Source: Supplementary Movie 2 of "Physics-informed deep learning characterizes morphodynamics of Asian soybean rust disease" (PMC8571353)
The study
The authors image Phakopsora pachyrhizi, the fungus that causes Asian soybean rust, germinating in vitro in a control solution (DMSO) or in several fungicides, and use image-based models to describe how its shape changes over time in each condition. The fungus starts as a spore, which can grow a germ tube.

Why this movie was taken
It is one of a small set of time-lapse movies, one condition each, taken to follow individual living fungi and to check and motivate models built mainly from fixed, stained snapshots. Here the spores are in Compound A, carbendazim, at 1.1 mg/L (label: 1.1 ppm), a fungicide whose putative action is on microtubules. The images are unstained and greyscale, a single field at x10 magnification and 20°C, with no fluorescent marker. Frames are 3 min apart; the printed clock runs from 0 to 16 h, and the supplement gives the imaging as 60 min after mixing with the compound. Scale bar 250 µm.

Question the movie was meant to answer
How do individual spores and any germ tubes change in shape and length over time in this compound?

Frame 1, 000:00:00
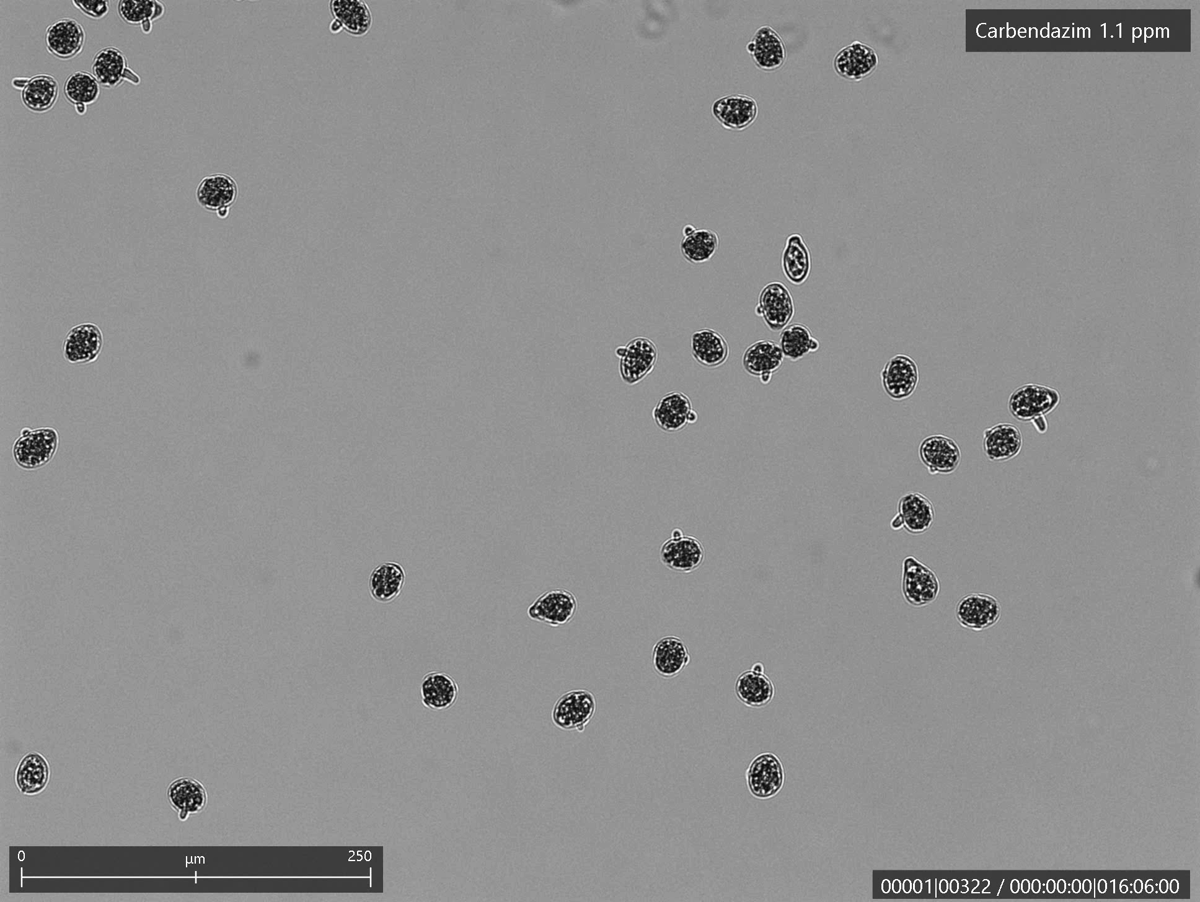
These are spores of *Phakopsora pachyrhizi*, presumably urediniospores, the airborne stage that infects soybean leaves. Each is a single walled cell about 25-30 µm long, and its densely granular interior probably reflects stored lipid droplets and other reserves. In rust fungi generally, a hydrated spore softens its wall at one site and pushes out a germ tube. Turgor drives the tube forward while secretory vesicles bring new wall and membrane to the tip, and cytoplasm moves out of the spore behind it. On a leaf, the tube would then form an appressorium and penetrate the epidermis.

Carbendazim binds β-tubulin in susceptible fungi and blocks microtubule assembly. Actin can often support early outgrowth, while microtubules help with long-range transport, nuclear movement and a stable growth axis. The movie therefore asks whether tubes start, how far they extend and whether they keep their shape.

Germination is already under way about an hour after mixing: many spores carry a rounded bud or short peg, and the longest tubes reach only about 10-15 µm. Others show no clear outgrowth, so the population is not synchronous. Spore bodies remain densely filled, consistent with little cytoplasm having moved out. Polarity has thus been established despite the drug, but one frame cannot show whether growth is slowed.

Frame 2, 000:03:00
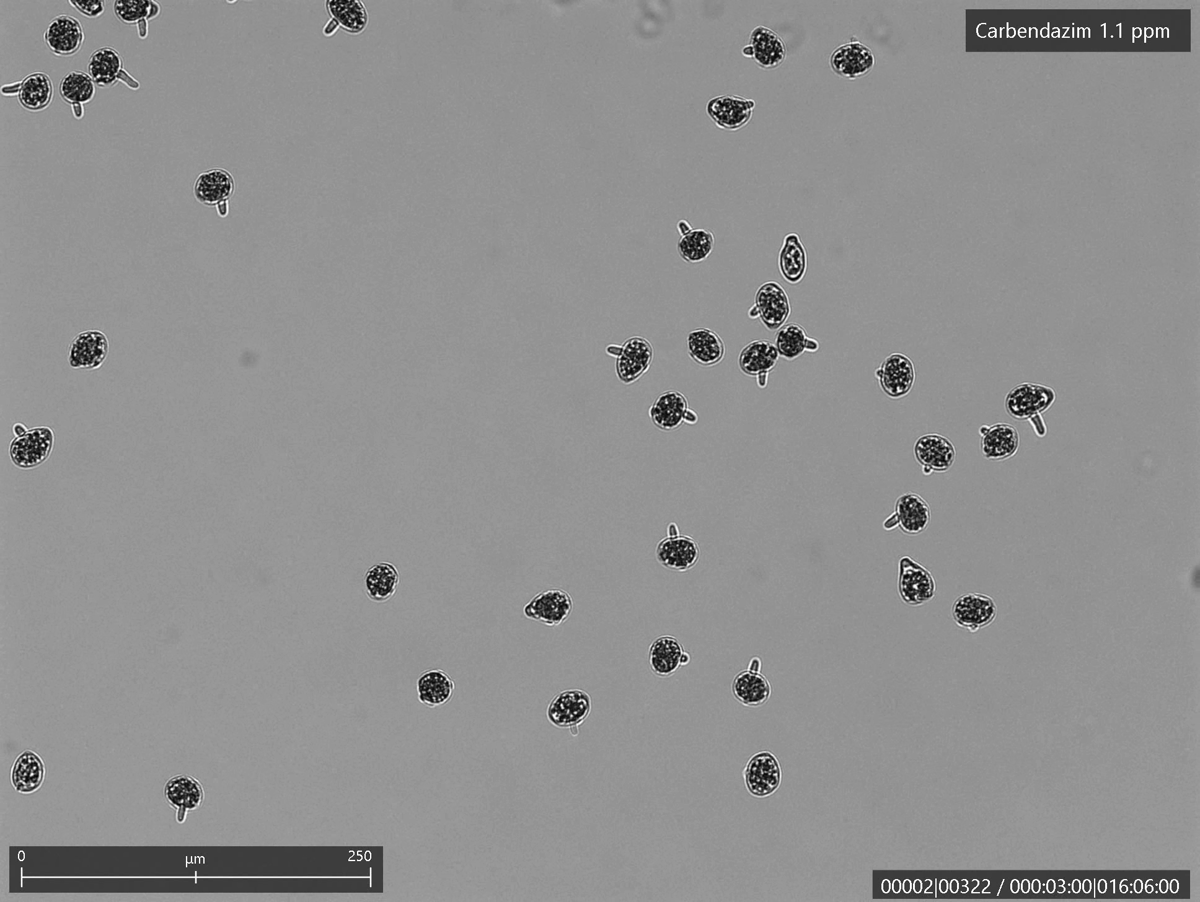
The germinating spores have moved from bud emergence to elongation at the tip. Rounded buds have become short, straight pegs of nearly even width, and clear examples have gained about 2.5-4 µm in three minutes, or roughly 1 µm per minute. New spores are also joining: several that had a barely raised spot on the wall now carry a distinct round bud, and one near the top of the field a thin peg, while others still show no clear outgrowth. The spread in length therefore partly reflects when each spore started.

A peg that lengthens without widening implies that new wall is being confined to a small apical zone, probably with turgor supplying the force and actin guiding vesicles over this short distance. Carbendazim has not stopped this early phase. Spores in the DMSO movie gain a similar 3-5 µm over the same interval, so any slowing is mild at most. Microtubules may be dispensable here, or only partly affected at this dose. The spore bodies remain densely granular, so these short tubes have drawn little visibly on their contents.

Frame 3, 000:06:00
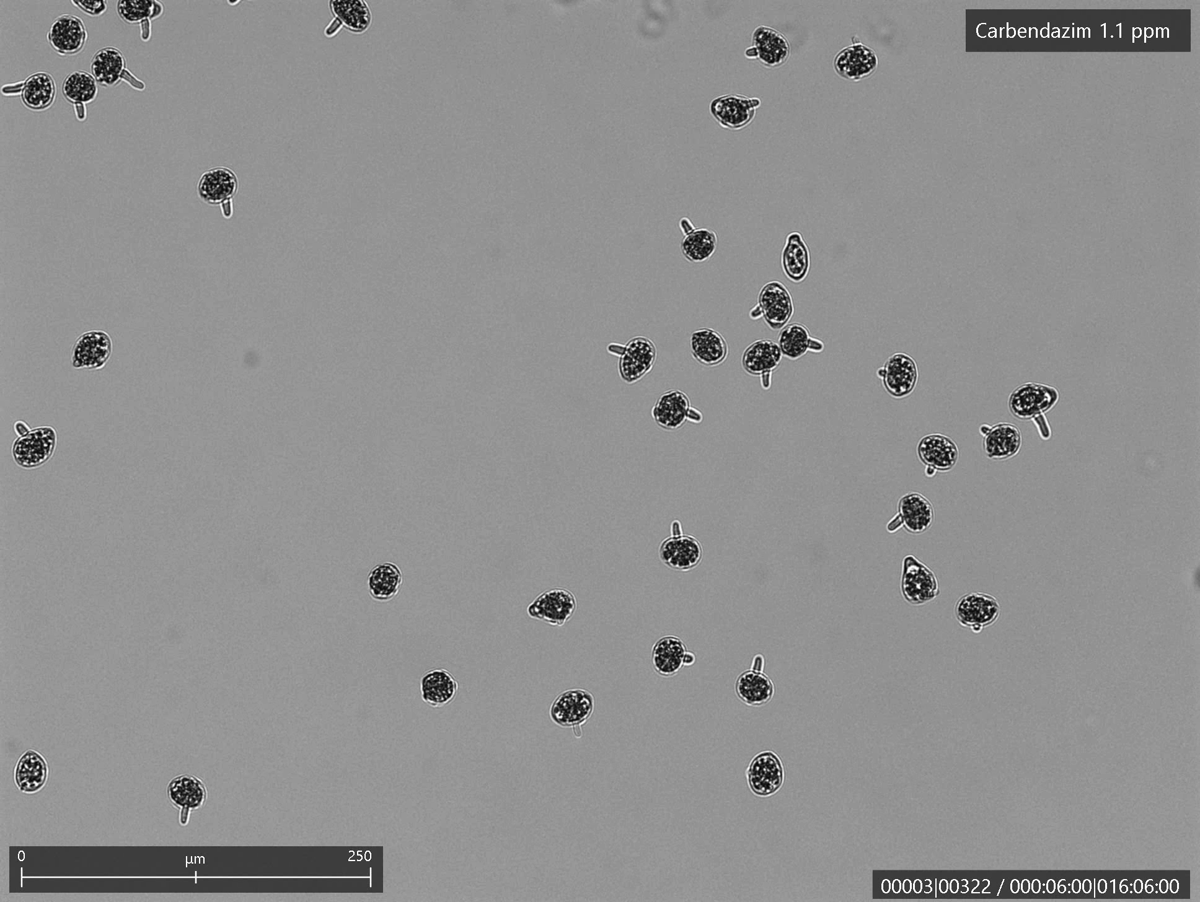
The germ tubes are still extending at their tips, but only modestly: the clearer ones gained roughly 1-2 µm in three minutes, or about 0.5 µm per minute. That is about half the gain of the previous interval. Tubes in the DMSO movie show the same drop, so it is not a carbendazim effect; it could be a brief fast phase, a change of conditions as imaging began, or an uneven first interval. The longest tubes are now about 15-20 µm and remain straight and narrow, so wall addition is still confined to the apex, with no swelling or bending to suggest lost polarity.

Germination is also still recruiting spores. The thin peg on an upper-right spore has lengthened a little, and a teardrop-shaped spore shows a slight bump away from its tapered end. That taper is therefore probably original spore shape rather than a germ tube. Several spores remain without clear outgrowth. Establishing a growth site evidently survives this dose, perhaps through actin; any microtubule-dependent defect may appear only in longer tubes.

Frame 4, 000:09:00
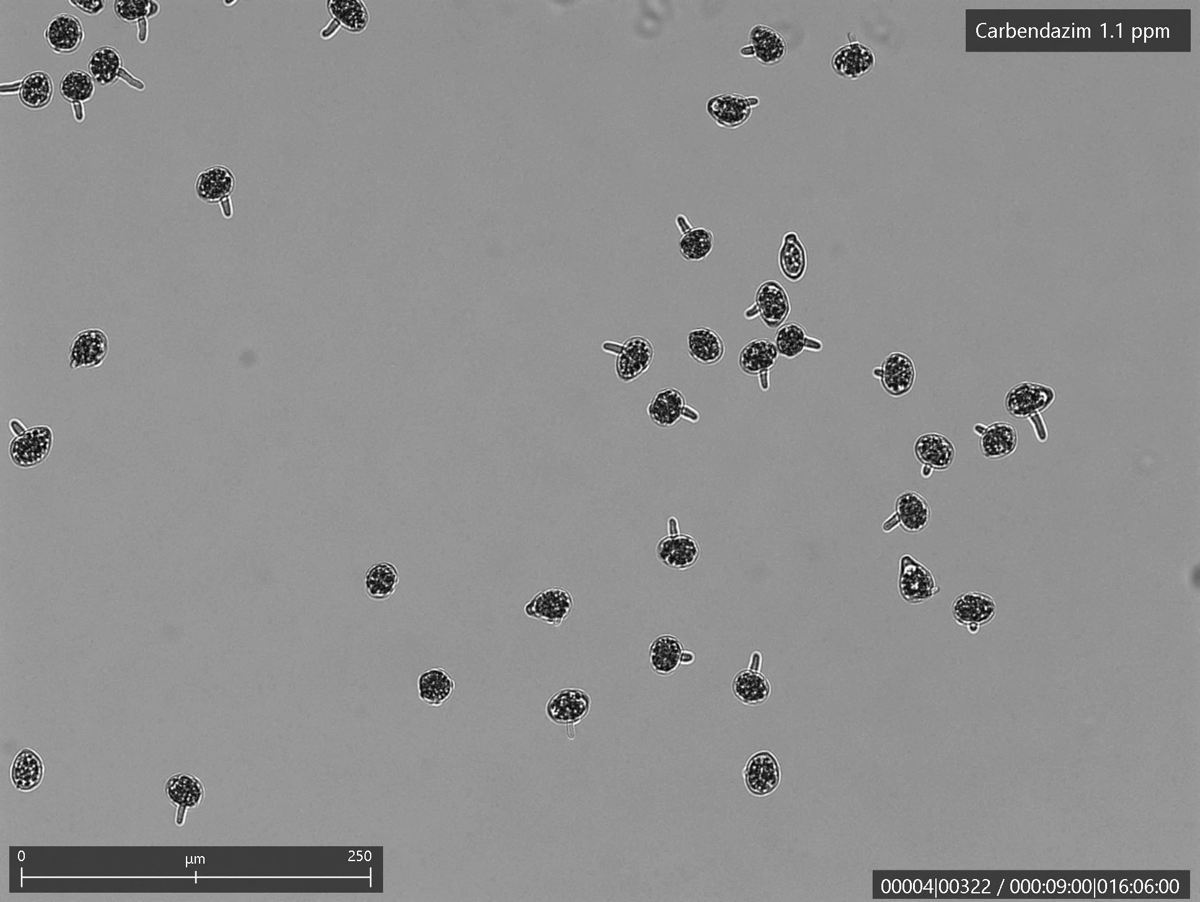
The germ tubes keep extending by tip growth at about the pace of the last interval. Clear examples gained roughly 1.5-2 µm in three minutes, or 0.5-0.7 µm per minute, so growth has not stalled. Tubes in the DMSO movie advance at much the same pace, which argues against a strong early slowing by the drug.

Younger outgrowths are following the same path: rounded buds on spores to the right of the central cluster have become short pegs without widening. The teardrop spore's slight bump is now a small lateral peg away from its tapered end, confirming that it has germinated there. Each spore thus seems to establish a growth site and then hold wall delivery at a narrow apex.

The tubes show no swelling or new branching, and spore bodies remain densely granular. Polarized growth persists in carbendazim, probably supported by actin over these short distances; in Aspergillus, tip growth also continues without microtubules as long as the actin motor myosin-V is present (PMC3237463). Several spores still show no outgrowth; delayed germination, dormancy, inviability or drug inhibition could explain them.

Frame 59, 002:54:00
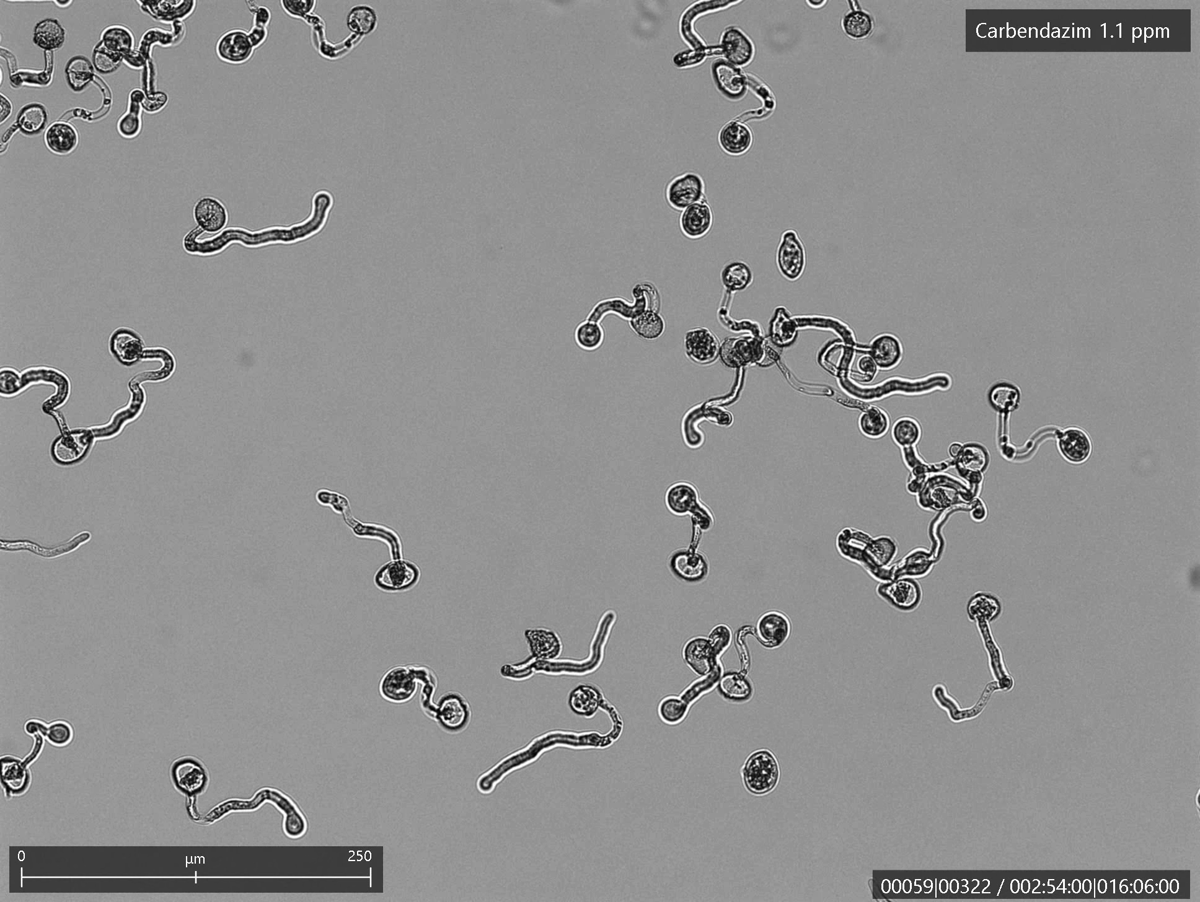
Most germ tubes have switched from straight pegs to long, zigzag tubes, and many have formed a rounded terminal body. The bends arose as the tubes grew: from about 45 to 75 minutes, several tips paused, showed as a small round end, then set off again at a sharp angle. The round end may be a brief swelling or a tip turned out of the plane. The longest tubes reach about 130-150 µm, averaging roughly 0.8 µm per minute. Many tips have now nearly stopped, but a few, such as the lower-right tube, still gain about 0.6 µm per minute.

Tubes in the DMSO movie reach similar lengths but curve smoothly one way; tubes traced here turn more sharply and often reverse direction. That favours an effect of the compound on the growth axis rather than on extension. In Aspergillus, losing microtubule motors or microtubule-linked tip markers also gives zigzag hyphae that still grow (PMC2728830). Microtubules are not labelled here, so the link remains an inference.

Cytoplasm has moved forward. Many spores are now pale and vacuolate, and some tubes are clear behind dense tips or bulbs, probably because expanding vacuoles push the shrinking cytoplasm tipward. The bulbs, about 15-22 µm wide, are probably appressoria, since this fungus can form them on artificial surfaces (PMC3431228) and similar bodies form in DMSO.

Several spores lacking outgrowth at 9 minutes now bear tubes. At least three remain dense and ungerminated.

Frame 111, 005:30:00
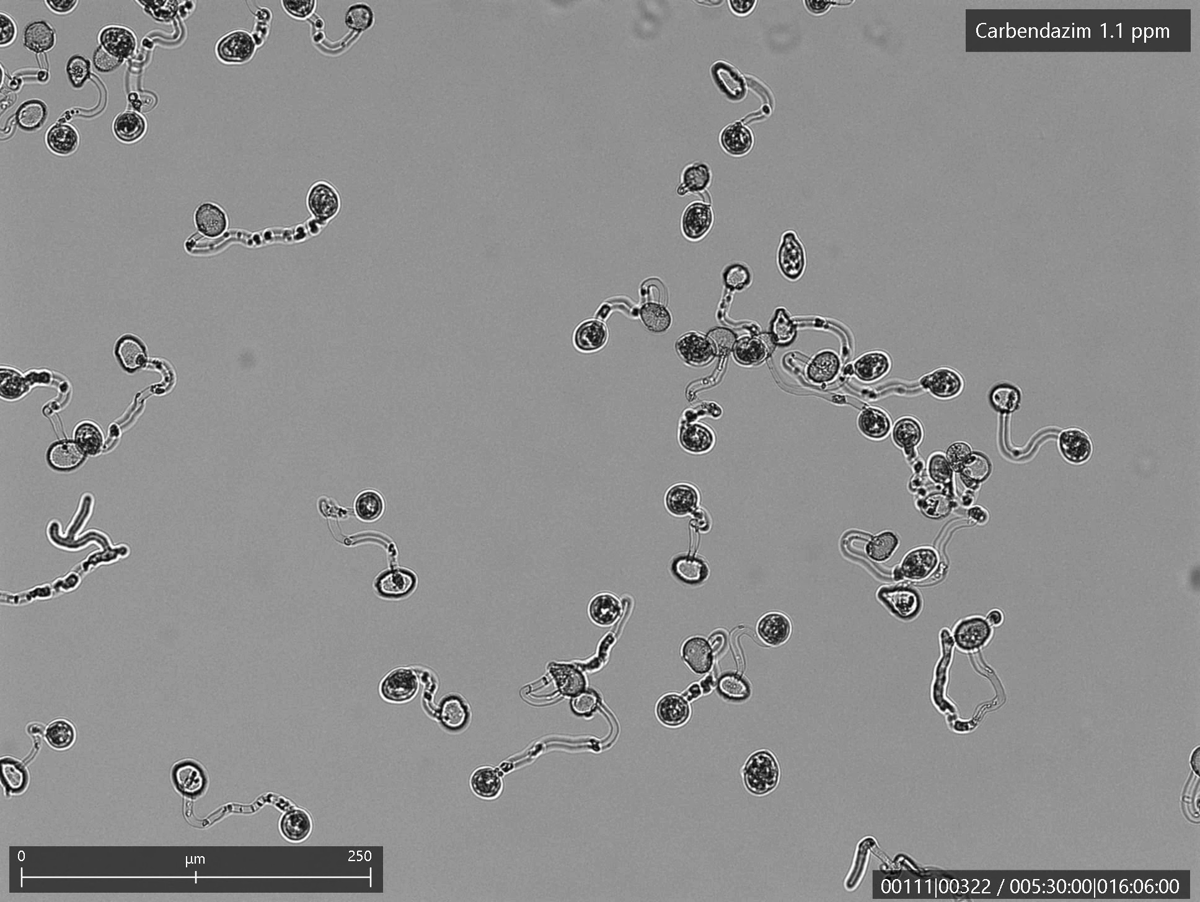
Most of the fungi have stopped elongating and moved their cytoplasm into terminal bodies, by two routes. Several tubes, including the longest ones, have swelled at almost the same tip position, so elongation gave way to isotropic growth there. Others gave up the old apex and made a new tip behind it. One lower tube budded sideways about 10 µm behind its tip at about 3:40, and this side branch, not the apex, swelled by 4:30 and filled by 5:00. A tube to its left followed the same course. The tube entering from the left edge sent a branch back along itself by 4:06 and then another from that branch.

The lower-right tube lengthened by a few tens of micrometres, then put out a thin side process near its tip; a dense knob now appears on the far side of its own spore, probably that process after crossing it.

Terminal bodies are now typically 19-24 µm across and packed with granules, close to the 22-25 µm of those in the DMSO movie. Such uniform, filled ends favour true appressoria over swelling from lost polarity. The DMSO tubes I compared end directly in their bodies, without side branches, so repeated tip replacement may reflect a weakened growth axis in the compound.

Spores and tubes behind the bodies are mostly clear, with dark cytoplasmic beads probably stranded between vacuoles. DMSO tubes empty almost cleanly, so stranding may also be a compound effect. Forward transport still occurs; whether nuclei moved and divided normally cannot be seen.

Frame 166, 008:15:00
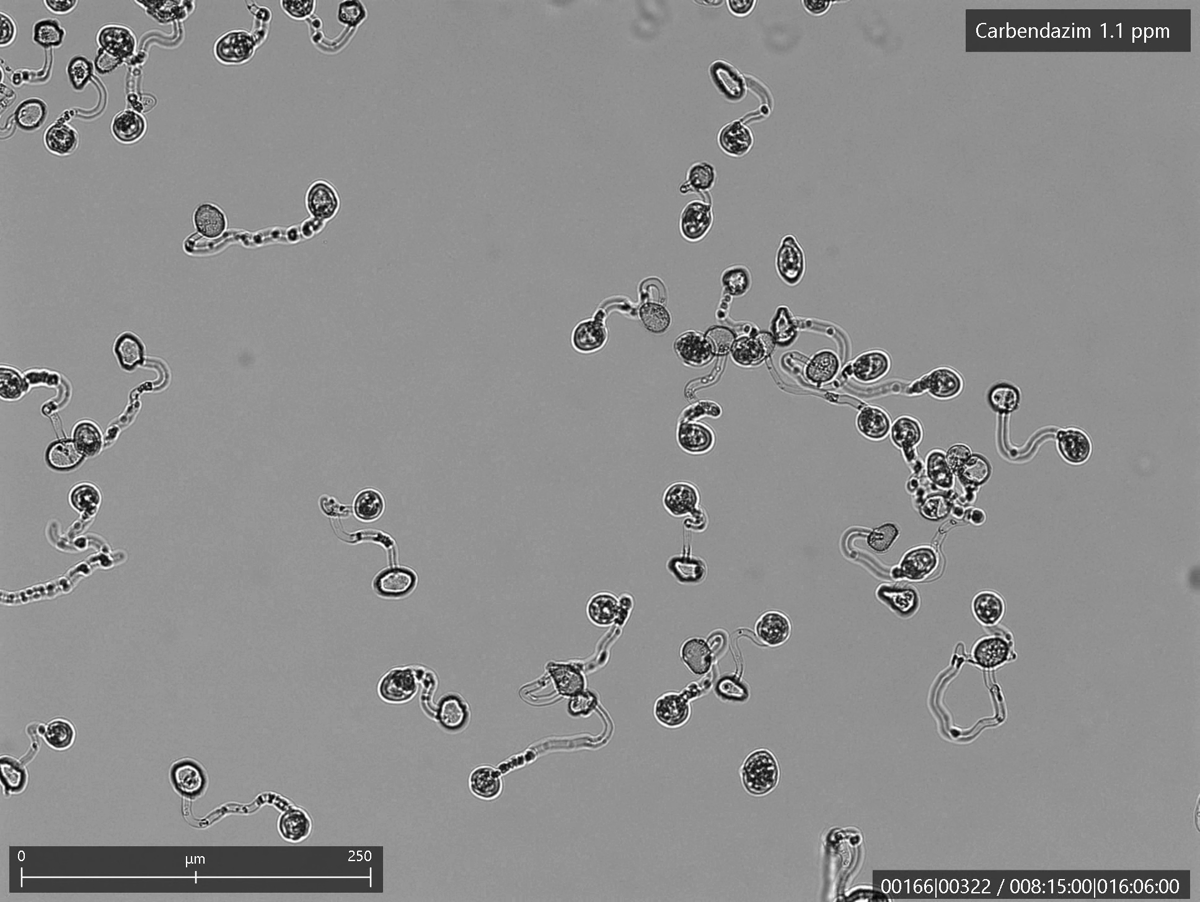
The last active fungi have finished moving their cytoplasm into terminal bodies, and the emptied spores behind are starting to collapse. In the fungus at the left edge, the newest of its competing tips swelled from about 6:10 and was filled by 7:00, while its older tips and tube turned pale or beaded. A single tip therefore took the cytoplasm in the end, after repeated restarts. In the lower-right looping fungus, the knob beyond its own spore grew out as a short tube, swelled by about 6:30 and was filled by 7:00 as the loop emptied. The knob was thus the tube's own new front, which had passed under or over the spore.

Several spores have become angular, folded or smaller, as expected when a vacuolated cell loses turgor and its wall buckles. Spent spores fold in the DMSO movie too, so this is not peculiar to carbendazim. Most terminal bodies remain round and filled, so they are probably isolated from this loss, perhaps by septa. In the smut Ustilago maydis, septa likewise separate a filled tip cell from empty, collapsed hypha behind it (PMC3098242). Some bodies now hold coarser pale inclusions, possibly fused vacuoles or lipid droplets.

No outgrowth from the bodies is visible. Carbendazim at this dose has not prevented this endpoint, even in late fungi. Three dense spores remain ungerminated, and the lemon-shaped one has gained a pale inclusion at one end.

